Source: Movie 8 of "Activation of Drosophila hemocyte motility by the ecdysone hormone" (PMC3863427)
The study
The authors examine the blood cells (hemocytes) of Drosophila around the larva-to-pupa transition, in the living animal and in culture, and test whether the hormone ecdysone and its receptor play a part in their behaviour.

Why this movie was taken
It is the in vivo test of the receptor inside hemocytes. The animal is a living white pre-pupa, about 1-1.5 h after puparium formation, imaged through the cuticle. The hemocyte drivers Pxn-GAL4 and Crq-GAL4 express both GFP (green, labels hemocytes) and UAS-EcRB2(F645A), a dominant-negative ecdysone receptor. Single panel; each image is a projection of a Z-stack (slice interval printed as 4-6 mm, presumably µm), taken about every 3 min, so many file frames may be repeats. The printed clock runs from 00:00 to 42:00, read here as min:s. Scale bar 100 µm. The movie was identified from file order and the in vivo GFP view; no genotype is printed.

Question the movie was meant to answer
How do hemocytes with this receptor construct look, and how are they distributed over time, at this stage?

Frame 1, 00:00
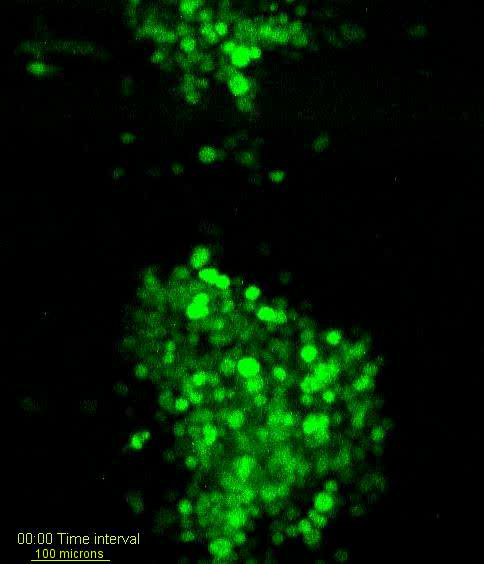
The GFP-labelled cells are hemocytes, mostly plasmatocytes, the macrophages of the fly, lying in the body cavity beneath the cuticle. In larvae, many are known to sit in segmentally repeated sessile patches against the body wall while others circulate in the hemolymph. Around puparium formation, a pulse of ecdysone normally coincides with their mobilisation: they leave the patches, spread, become migratory and engulf the debris of dying larval tissues. Ecdysone acts through a nuclear receptor, EcR paired with Ultraspiracle. Here the hemocytes themselves express EcR-B2(F645A), which competes with the native receptor but activates target genes poorly, so the movie asks whether they need to read the hormone directly in order to change behaviour.

At the outset the hemocytes are crowded into one large, dense aggregate and part of a second, with only scattered cells in the gap between them. Most look round and smooth-edged, without obvious protrusions, although thin lamellipodia could be missed at this resolution. The largest bright bodies are probably overlapping cells or saturated signal in the projection. Rounded, clustered cells would fit a persisting larval-like state, but one frame cannot show whether they are attached, drifting or migrating, and no control is shown here.

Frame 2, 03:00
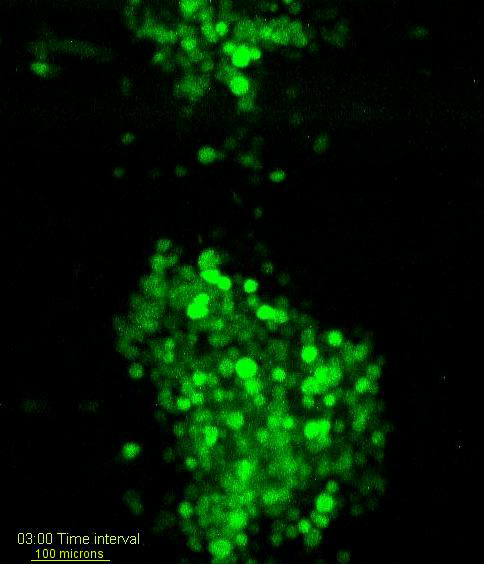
Most of these hemocytes are held in place rather than circulating. The brightest cells in the large aggregate keep nearly the same positions and neighbours over 3 min, and so do most isolated cells in the gap, where no crowd is there to trap them. That suggests attachment to the body wall or another tissue, since cells free in moving hemolymph would probably have been displaced.

One flank of the large aggregate is looser: dimmer, probably deeper cells now extend beyond the earlier edge by roughly 15-40 µm, while brighter cells close by barely move. Several dim cells seem to have shifted together without elongating, so movement of underlying tissue or hemolymph, or a change in which depths were captured, is more likely than crawling. Individual cells cannot be matched confidently there. A small doublet beside the aggregate is loose too: it now looks like one rounded cell, perhaps through overlap, and lies about 10-15 µm farther out and away from the gap. Two faint cells have also appeared in the gap. There is still no clear dispersal or polarised migration, but 3 min is too short to call it blocked.

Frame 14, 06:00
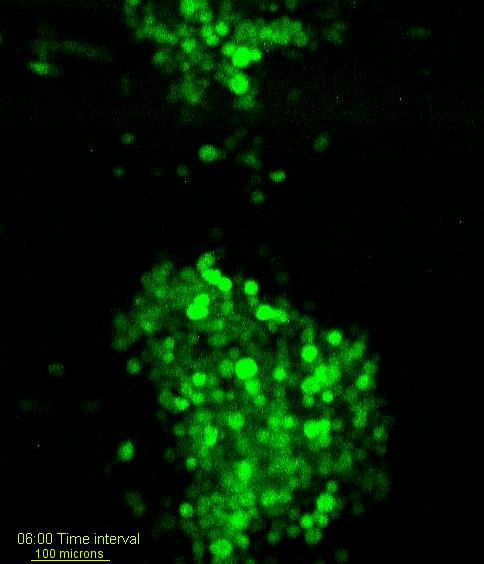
Two populations of hemocytes now seem to differ in how firmly they are held. The brightest cells in the large aggregate and most isolated cells in the gap keep their positions for another 3 min, which strengthens the case for attachment. The dim cells on the aggregate's shoulder facing the gap are looser: the few that jutted toward the gap are no longer there, and the shoulder has a more rounded outline. Such group rearrangement beside fixed neighbours still fits hemolymph or tissue movement, or a change in captured depth, better than crawling.

A dim hemocyte has also appeared about 100 µm beyond the aggregate's edge. If it came from there, it covered over 30 µm per minute, probably too fast for crawling, so it more likely drifted in or rose into the imaged depth. One lone cell beside the aggregate shifted about 5 µm and now carries a thin, faint process, roughly 20-25 µm long, pointing outward and away from the gap. That could be an exploratory protrusion or a tether to the tissue, so at least one cell with the receptor construct is not smooth-edged. The population otherwise remains rounded and clustered.

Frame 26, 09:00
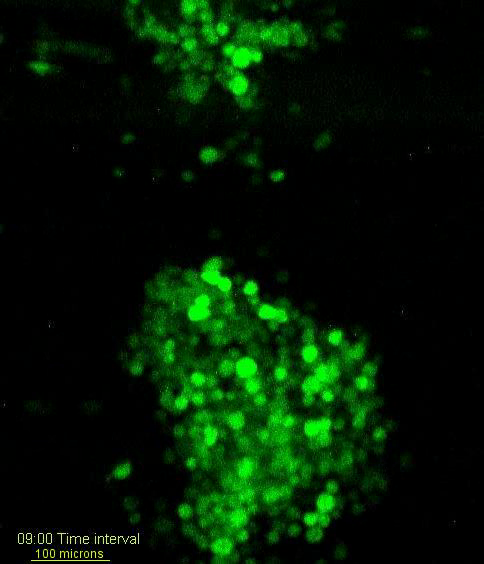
Most hemocytes stay rounded and anchored, but a few at the margins are now clearly moving or being carried off. The lone cell beside the large aggregate, which shifted only about 5 µm before, has travelled roughly 25 µm along the flank, away from the gap. It is now stretched obliquely, and its thin process still points outward but is much shorter, as if the body had drawn up toward the tip. Bright cells nearby hardly move. At about 8 µm per minute this could be a fast crawl behind a leading process, or a loosely held cell swinging in hemolymph on a tether; a single step cannot separate these.

Loose cells also come and go. The dim hemocyte that had appeared far out is gone, fitting drift or a change in depth, and the dim cells along the same flank have thinned, pulling that edge in. A gap cell has vanished, but as it had not been there at the start it was probably a passer-by rather than an anchored cell letting go. Another gap cell, present from the start, has moved about 9 µm across the gap. The receptor construct therefore does not freeze every cell, but the aggregate is not dispersing.

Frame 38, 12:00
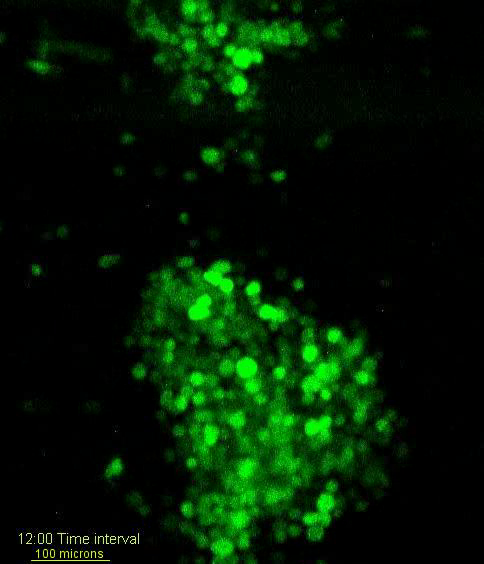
Loose hemocytes have now turned up in number outside the large aggregate, while its attached core stays put. At least five cells occupy previously empty space around the gap-facing shoulder, from just off the edge to about 140 µm away. The farthest would have needed over 40 µm per minute to come from the aggregate, so hemolymph probably carried them in, or they rose into the imaged depth. The nearest could have detached from the shoulder, but no departure was captured. Several arriving together suggests a pulse of flow or body movement rather than coordinated migration.

The lone cell beside the aggregate has slowed and turned: it moved about 10 µm outward, not farther along the flank, and looks less tapered. Two dim cells nearby seem to have shifted slightly inward, which argues against one shared tissue shift. Crawling is thus more plausible for the lone cell, though a tethered cell swaying in hemolymph could do the same.

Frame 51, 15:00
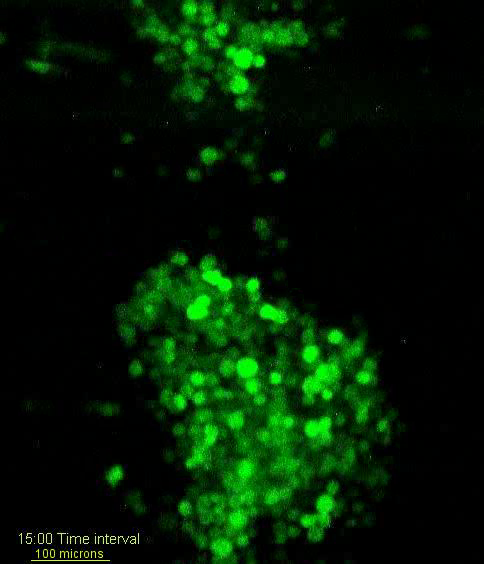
The loose hemocytes turn over almost completely while the anchored ones stay put, which fits passive transport better than migration out of the aggregate. The five or so cells seen outside the shoulder have gone from those positions, and two dim cells now lie in the gap just beyond it. None can be matched confidently, so drift or a change in depth remains likely.

Dim cells on the shoulder again bulge outward, by roughly 15-30 µm, beside bright cells that barely move. This edge has already extended and drawn back, so it looks like a loosely held layer shifting with hemolymph or tissue rather than the start of dispersal.

The lone cell beside the aggregate moved only about 8 µm, now away from the gap, and has become rounder. Its irregular path fits slow, undirected crawling or swaying on a tether. One small cell inside the aggregate also shifted about 9 µm while its neighbours stayed, so the core is not wholly fixed.

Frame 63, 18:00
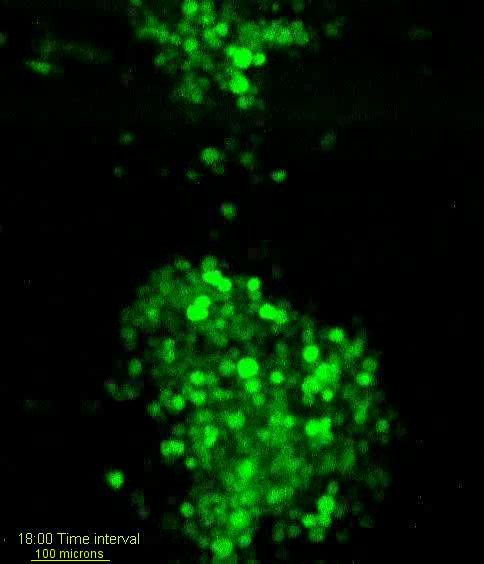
The aggregate's exposed flank is now the loosest part of the system, and its bright cells are no longer exempt. Until now mainly dim hemocytes came and went, but a bright, rounded pair now sits at the edge facing the lone cell, while the bright chain about 30 µm further in has lost its outer part. If these are the same cells, they moved at roughly 10 µm per minute, whether by fast crawling or by detaching and being pushed by hemolymph. Arrival from elsewhere is also possible, because the move itself was not captured.

Dim cells have also gathered just outside this flank, and an elongated one farther off has gone. In the gap, the two dim cells have been replaced by a single brighter one about 45 µm away, again without a secure match. The lone cell moved only about 5 µm and is rounder, so it shows no sustained migration. Most bright core cells keep their neighbours, so this is local loosening at the margin, not dispersal.

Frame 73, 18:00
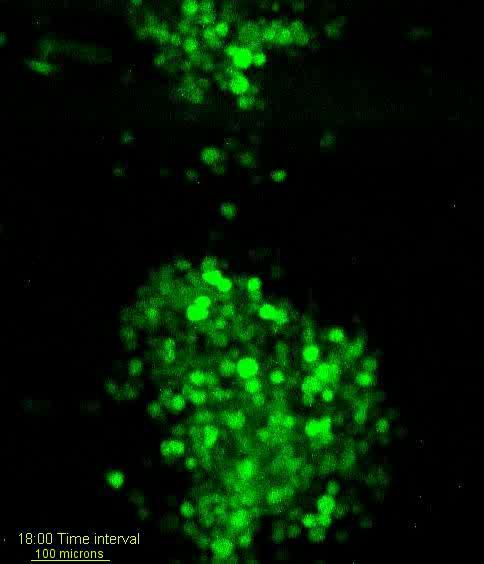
The hemocytes show no new behaviour here, because the clock still reads 18:00 and this is the same time point repeated. The bright pair at the exposed flank, the lone cell beside it and the single cell in the gap all hold their places, but with no biological time elapsed, that stillness says nothing about how firmly they are attached or whether the receptor construct restrains them.

The repeat does support the 18:00 description: the rounded pair and the few dim cells just outside the flank persist in this slightly sharper copy, so they are unlikely to be compression flicker. The finer grain inside the cells also comes with that sharper copy and should not be read as new vacuoles or engulfed debris. Whether the flank keeps loosening has to wait for the next time point.

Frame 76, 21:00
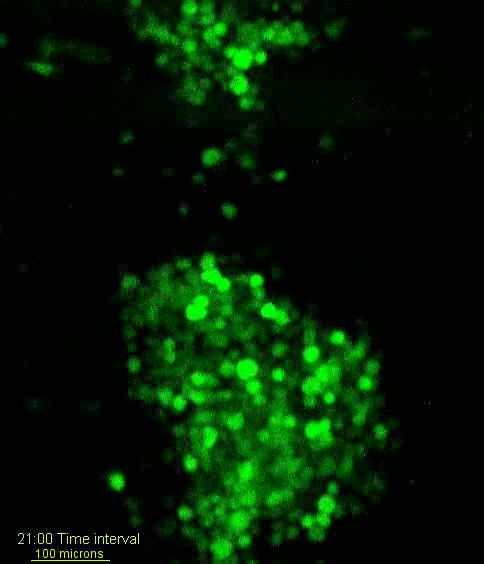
The loosening at the aggregate's exposed flank has not grown into dispersal. The bright pair that sat at this edge is gone, and a small cell about 30 µm inward now looks larger and brighter. One of the pair may have swung back and overlapped it, but the second is unaccounted for, so being swept off or leaving the imaged depth is equally possible. Loose cells shifting with hemolymph now explain this better than fast crawling.

The gap behaves differently. The brighter hemocyte that turned up there at 18:00 has moved only about 1 µm, so a newcomer seems to have stuck. A dimmer gap cell has crept across the gap since the start, about 29 µm in 21 min, while neighbours on either side moved under 3 µm; it is either crawling slowly or riding on deeper tissue.

The dim cells outside the flank have faded. A dim hemocyte has appeared at the gap-facing shoulder and another in the gap, both without traceable origins. The lone cell moved only about 3 µm and is round, as if re-anchored after its earlier displacement. Most core cells keep their neighbours and stay rounded.

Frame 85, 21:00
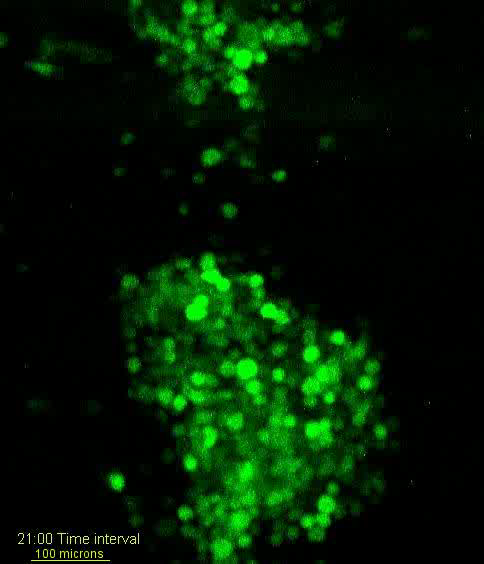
The hemocytes do nothing new here: the clock still reads 21:00, so this is the same time point repeated. The stillness of the aggregate, the gap cells and the lone cell therefore adds no evidence about attachment or about what the receptor construct does.

The sharper copy does test the last description. The bright pair is still missing from the exposed flank, so compression did not hide it; whether those cells swung inward, were swept off or left the imaged depth remains open. A few very dim hemocytes do persist outside this flank, near the lone cell, so that loose fringe had thinned or dimmed rather than emptied. Several faint cells in the gap also hold up, which makes them more likely to be real hemocytes, probably deeper or weakly expressing GFP. Most cells still look rounded, with no clear protrusions, though thin lamellipodia could still escape detection.

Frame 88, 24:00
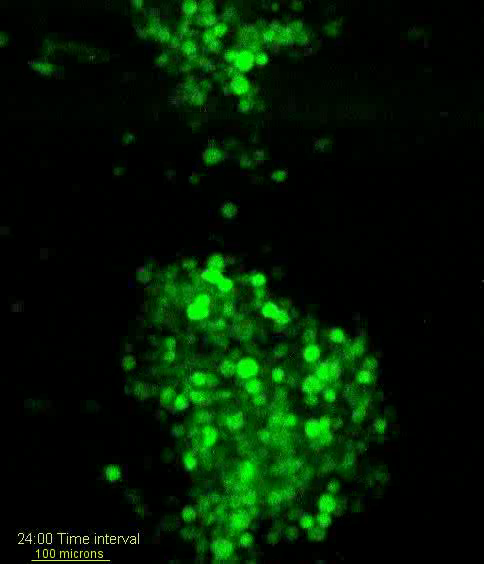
The loosely held layer on the gap-facing shoulder has drawn back again while the attached core stays put. Dim hemocytes there now sit about 20-25 µm further in, yet bright neighbours shift by only 2-3 µm. A dim cell lower on the same flank moved roughly 6 µm the opposite way, outward, so the whole aggregate is not contracting. This edge has now bulged and retracted more than once, which fits hemolymph or nearby tissue rocking weakly attached cells, or a change in captured depth, better than outward migration.

The lone cell has moved again, about 12 µm and now toward the gap, so my suggestion that it had re-anchored looks wrong. Its reversals and round shape fit swaying on a tether or undirected crawling. One small cell has gone from the gap, but most others remain. After 24 min these receptor-construct hemocytes are still largely rounded and clustered, though without a control this cannot be attributed to the construct.

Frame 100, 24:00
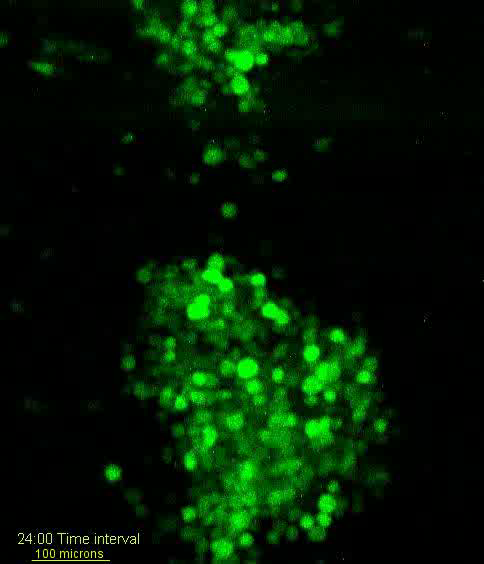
The hemocytes do nothing new here: the clock still reads 24:00, so this is the same time point repeated. The stillness of the aggregate, the gap cells and the lone cell is therefore not evidence for attachment or for any effect of the receptor construct.

This slightly sharper copy does support the last description. The aggregate keeps the same outline on its gap-facing side, so the drawn-in layer of dim cells there was not a compression effect, though a change in captured depth remains possible. Two dim hemocytes still lie near the lone cell, and several faint ones remain in the gap and well outside the aggregate, so a sparse population of deeper or weakly GFP-expressing cells probably surrounds the clustered ones. The lone cell is still round, with no visible tail or leading edge, which leaves swaying on a tether and undirected crawling equally open.

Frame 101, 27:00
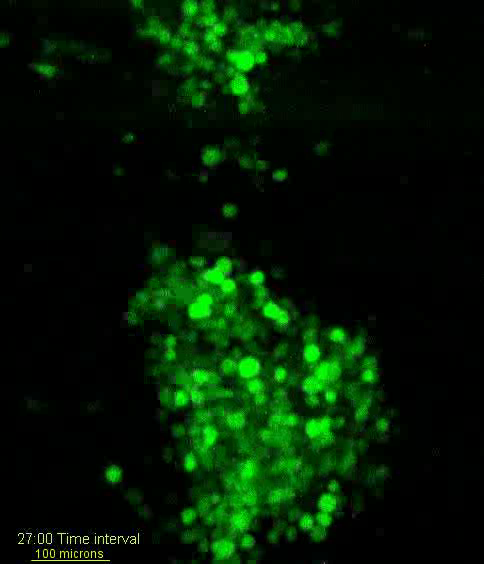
The loosely held hemocytes on the gap-facing shoulder have swung outward again while the attached core stays put. Dim cells there now extend roughly 15-25 µm past the edge of 24:00, with one more just outside it. Lower on the same side, two dim cells have gone and the margin has drawn in. Cells could have been carried along the flank from one site to the other, but that needs about 20 µm per minute, fast for crawling, and no cell can be matched. Repeated bulging and retraction without net spread still favours rocking by hemolymph or tissue, or a change in captured depth. The sharp new edge may partly be compression.

One bright cell at the shoulder shifted about 10 µm and its two neighbours only 3-4 µm, so attachment varies even within a small cluster. The lone cell moved only about 2 µm; its motion is intermittent. The gap's brighter cells also held still, and the population remains rounded and clustered.

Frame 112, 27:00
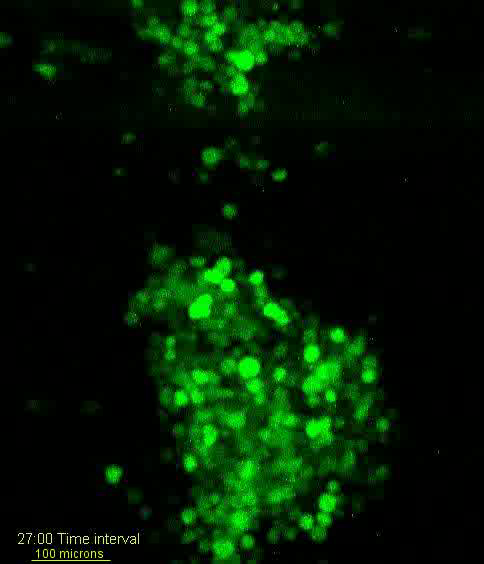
The hemocytes do nothing new here: the clock still reads 27:00, so this is the same time point repeated. The stillness of the aggregate, the gap cells and the lone cell says nothing further about attachment or about the receptor construct.

The sharper copy does support the outward swing at the gap-facing shoulder. The dim layer there still reaches as far out, and its blocky edge now resolves into several separate, rounded hemocytes, so the straight edge was compression but the cells are real. They look like individual loosely held cells rather than a spreading sheet, and none is visibly stretched outward, which fits passive displacement better than crawling, though a change in captured depth remains possible. A tapered cell beside the second aggregate looks blunter in this copy, so its pointed end should not be taken as a protrusion.

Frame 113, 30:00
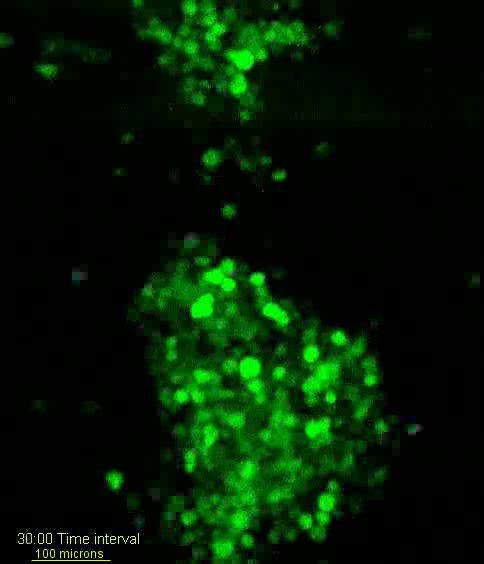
Loose hemocytes have again turned up on several sides of the large aggregate while its attached core stays put, much as at 12:00. One lies about 30 µm off the flank opposite the lone cell, one about 70 µm beyond the gap-facing shoulder, and a third roughly 150 µm away. The farthest would have needed about 50 µm per minute to come from the aggregate, so hemolymph drift or a change in captured depth is likelier than crawling.

The shoulder's dim layer has also rearranged: the outlying cell just beyond it is gone, the outermost cells have faded, and another dim cell sits on its gap side. Fresh compression may hide some of these.

The lone cell moved about 9 µm away from the gap, reversing its 24:00 step, and looks slightly longer. That back-and-forth favours a tether or undirected crawling over sustained migration. Most bright core cells shifted only a few micrometres, so by 30 min there is turnover at the margins but no visible dispersal.

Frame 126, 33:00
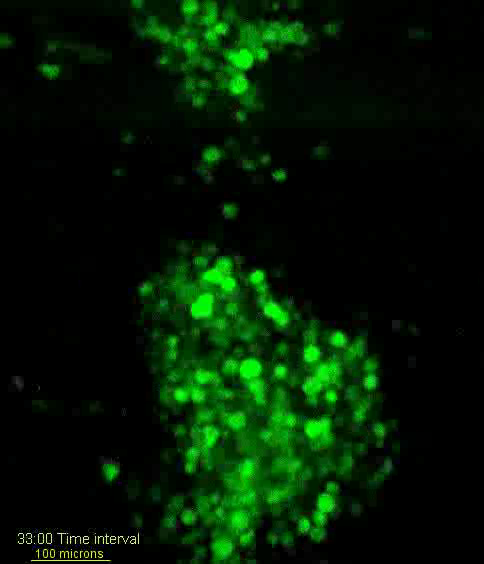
Loose hemocytes around the large aggregate have turned over again while its attached core holds. All three outlying cells of 30:00 have left those positions. Other dim cells now lie just off the flank opposite the lone cell, and another roughly 170 µm out on the lone cell's side. None can be matched, so hemolymph drift or a change in captured depth still explains this best. By contrast, two very faint bodies on the lone cell's side barely move, so dim does not always mean loose.

The shoulder's outermost dim layer has faded or drawn in, although fresh compression may exaggerate this, and one cell at its edge looks brighter.

The lone cell reversed once more, moving about 13 µm toward the gap. It now seems to taper at its rear, which could be a trailing tail or a tether, but needs a sharper view. Bright core cells shifted only a few micrometres and stay rounded, so there is still no visible dispersal.

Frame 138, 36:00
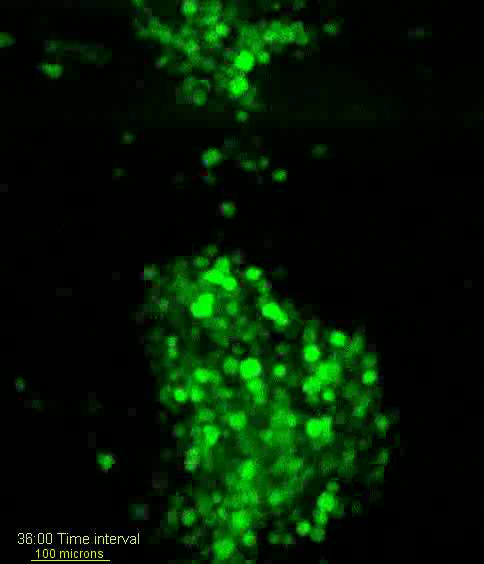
Loose hemocytes at the aggregate's margins have shifted together toward the gap, while the attached core moved only a few micrometres. The lone cell moved about 14 µm that way and slightly outward, its second step in a row toward the gap: roughly 27 µm in 6 min. That is compatible with crawling and weakens my picture of simple swaying on a tether. Yet two cells on the opposite flank and probably one at the shoulder also moved about 9-20 µm toward the gap, if matched correctly. A shared direction on both flanks favours hemolymph or nearby tissue dragging loosely held cells, with the core better anchored.

Not every outlying cell is adrift. The dim hemocyte about 170 µm out on the lone cell's side lies within about 4 µm of its 33:00 position, so it may have settled, at least briefly. The dim cells off the opposite flank have gone, and those capping the gap-facing edge of the shoulder have thinned. The lone cell's rear taper is no longer evident. Most hemocytes remain rounded and clustered.

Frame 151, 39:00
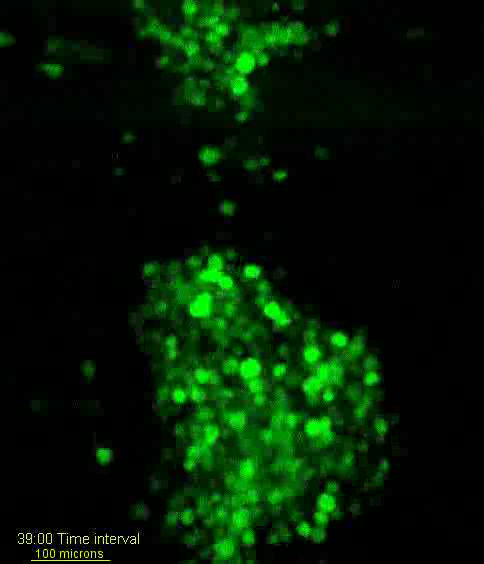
The lone hemocyte's path now looks more like slow crawling. It moved another 8 µm or so toward the gap, its third step in a row that way: about 35 µm in 9 min. This time it was not part of a shared shift, since dim neighbours closer to the aggregate stayed nearly put and one on the opposite flank seems to have moved about 10 µm away from the gap. In the sharper copy of 36:00 a faint streak also runs from the cell for roughly 20-25 µm, mainly toward the gap, and the cell has since moved toward that side. This could be a thin leading process, but it lies at the limit of what compression preserves, and a loose cell pushed by hemolymph is not excluded.

Another loose hemocyte has appeared on the lone cell's side, while the dim one farther out, which had held its place from 33:00 to 36:00, has gone. If they are the same cell, it covered about 90 µm, too fast for crawling, so drift or a change in depth is likelier.

Dim cells on the outer side of the shoulder are stronger again after fading at 33:00, another swing of the loosely held layer. Most hemocytes in the core shifted only a few micrometres, so clustering persists.

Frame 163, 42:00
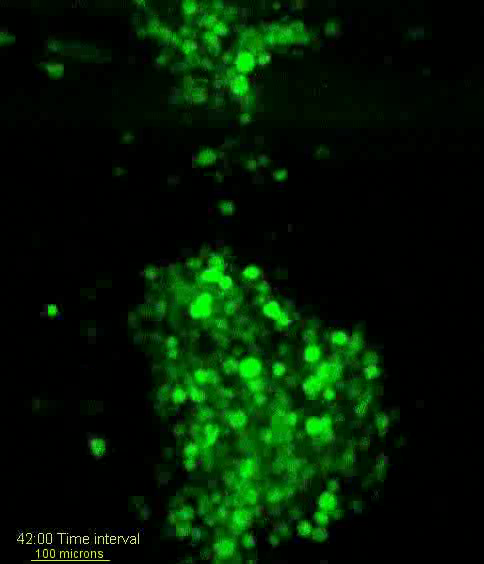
The lone hemocyte has taken a fourth step toward the gap, about 14 µm and slightly outward, making roughly 50 µm in 12 min. That pace, about 4 µm per minute, and its consistent direction fit crawling better than swaying on a tether. However, the other loose cell on this side has gone, and a smaller, brighter one now lies about 90 µm away in almost the same direction. If it is the same cell, about 30 µm per minute means hemolymph drift, and flow might be pushing the lone cell too; the match is insecure, so crawling remains unproven.

The attached core still moves only a few micrometres and keeps its neighbours, and the gap cell that arrived by 18:00 has stayed within about 4 µm for 24 min. By 42 min these receptor-construct hemocytes remain mostly rounded and clustered, with turnover at the margins. The companion control prepupa, filmed at about 1 h after puparium formation over the same 42 min, looks very different: its hemocytes are mostly scattered, often elongated, and keep exchanging places. The contrast supports impaired mobilisation when ecdysone signalling inside hemocytes is blocked, although it rests on one animal of each kind.

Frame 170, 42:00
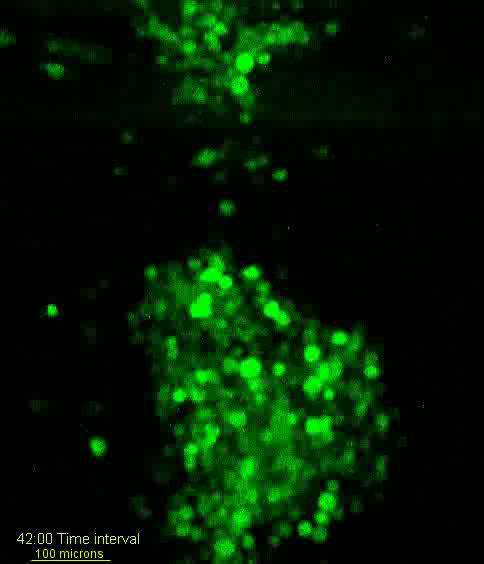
The hemocytes do nothing new here: the clock still reads 42:00, so this is the same time point repeated. The stillness of the aggregate, the gap cells and the two loose cells beside it adds no evidence about attachment or about the receptor construct, and small differences in texture within the aggregate come from recompression.

The new copy does test two details of the last description. The brightest gap cell still looks slightly elongated, so that shape is probably real, although two overlapping cells could produce it and no distinct protrusion is visible. The lone cell is round, but two faint specks now show about 15-20 µm ahead of it, in line with its travel. They may be the end of a thin leading process like the streak seen at 36:00, or compression noise, so crawling gains only weak support and hemolymph flow is not excluded. The small bright cell farther along the same side and several very dim ones near the aggregate also persist, supporting a sparse population outside the clustered hemocytes.

